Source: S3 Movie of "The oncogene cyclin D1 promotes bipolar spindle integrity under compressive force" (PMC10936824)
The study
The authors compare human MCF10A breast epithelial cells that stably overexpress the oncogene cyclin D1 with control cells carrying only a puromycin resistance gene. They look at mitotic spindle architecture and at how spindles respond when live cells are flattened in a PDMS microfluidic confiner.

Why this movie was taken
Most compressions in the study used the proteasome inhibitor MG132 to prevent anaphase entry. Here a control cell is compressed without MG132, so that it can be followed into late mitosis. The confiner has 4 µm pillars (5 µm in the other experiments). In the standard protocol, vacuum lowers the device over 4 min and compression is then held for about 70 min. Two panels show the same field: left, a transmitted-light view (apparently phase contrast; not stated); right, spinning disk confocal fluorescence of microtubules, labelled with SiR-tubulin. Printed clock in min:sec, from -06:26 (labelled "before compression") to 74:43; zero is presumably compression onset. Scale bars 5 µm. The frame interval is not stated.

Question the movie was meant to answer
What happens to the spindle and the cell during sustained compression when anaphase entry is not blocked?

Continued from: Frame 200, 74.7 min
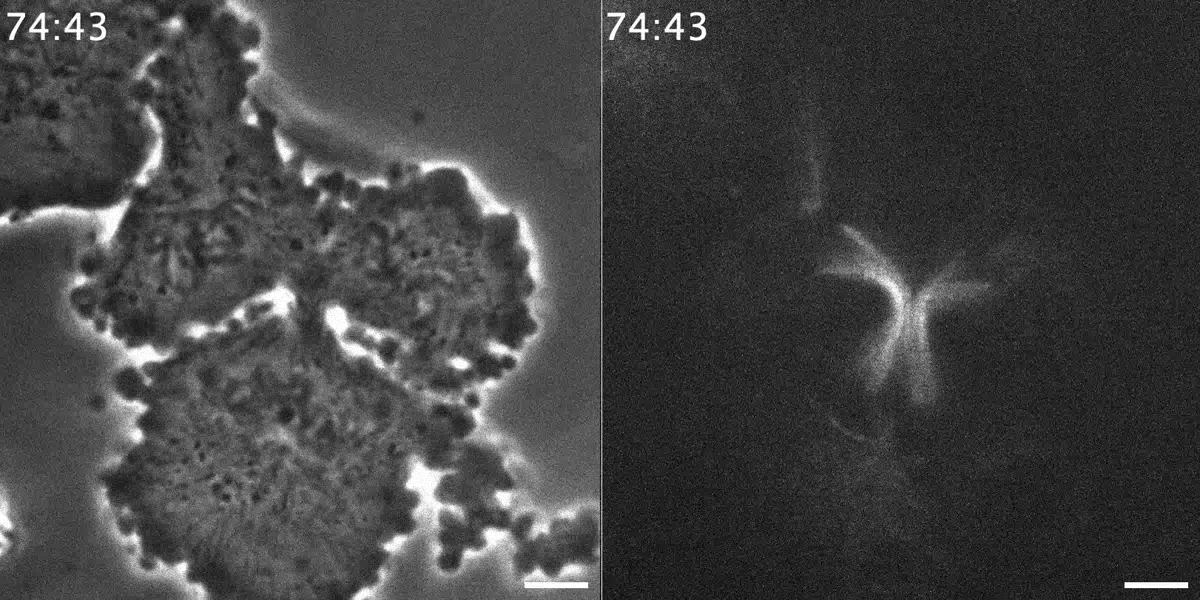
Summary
The mitotic spindle uses dynamic microtubules, motors and crosslinkers to attach and align chromosomes. APC/C-driven proteolysis then permits anaphase, and midzone microtubules direct cortical furrowing. At -06:26 this control cell was rounded, with a compact array about 10 µm across, probably an early spindle. By 05:04 it had flattened, and its bipolar spindle measured about 18 by 14 µm. Flattening probably drove much of that change, with normal maturation contributing. The spindle stayed metaphase-like, and its better-focused pole loosened and regathered (22:36-37:38). The other half became cleft from about 40:39 and opened into two lobes by 54:11, giving an apparently tripolar spindle. Anaphase began around 55:41, and by about 59:12 the chromosomes formed three sets. Fibres near the poles shortened, and two microtubule arms linked the focused pole to the lobes. A furrow crossed both arms and narrowed from about 21 µm at 62:41 to 2.5 µm at 74:43, slowing only in the last 2-3 minutes, while the arms were pressed into an X and the cortex blebbed.

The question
For this cell the movie answers the question fairly clearly; for compression in general, only partly. The spindle widened and lengthened (-06:26 versus 05:04), remained bipolar for over half an hour (22:36), then apparently split one pole (46:09-54:11). The cell still entered anaphase (55:41-57:11), separated three chromosome sets and nearly completed one main furrow (67:42, 74:43). Sustained confinement therefore did not prevent mitotic exit, but division was abnormal. The study's other compressed control cell (S1 Movie) also opened one pole late, by about 70 min, without entering anaphase, so the split is not unique to this cell. In HeLa cells confined to 3-7 µm, mitosis was delayed and divisions into more than two daughters became common (PMC3382600). The movie still cannot show that compression caused the split or delayed anaphase, because it has no uncompressed match or centrosome and DNA markers. It ends before abscission, so the final number of daughters is unknown.

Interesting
1. The pole split shortly before anaphase, and the third pole probably lacks centrioles. At 59:12-61:11 the focused pole and the nearer lobe's pole each show two tiny bright spots, probably a centriole pair, but the outer lobe shows none; in S1, a bright spot likewise stays with only one half of its split pole. This favours fragmented pericentriolar material or released minus ends over separated centrioles. Mitotic delay alone can fragment pericentriolar material, including pieces without centrioles, within about an hour in RPE1 cells (PMC5474744). I am fairly confident of the split and moderately of the mechanism, since the outer pole may be out of focus. Centrin and pericentrin markers, with MG132-arrested uncompressed and briefly compressed cells, would separate time from force.

2. Microtubule arms joined the focused pole to each lobe, but none visibly joined the lobes, and the main furrow crossed only the arms. Midzone bundles may therefore decide which sets share a daughter. The pattern is clear, but causality is uncertain: from about 71:43 a dip with a pale line appears between the lobes, so a second furrow is possible. PRC1, RhoA and DNA imaging, PRC1 depletion and longer recording would test this.

3. The nearer lobe still showed rods at 74:43, after the focused-pole chromatin had faded. A compact round body among that chromatin stayed dark, which argues against focus as the whole cause there. Decondensation may be unsynchronised; confidence is low to moderate. H2B and lamin markers in z-stacks would test it.

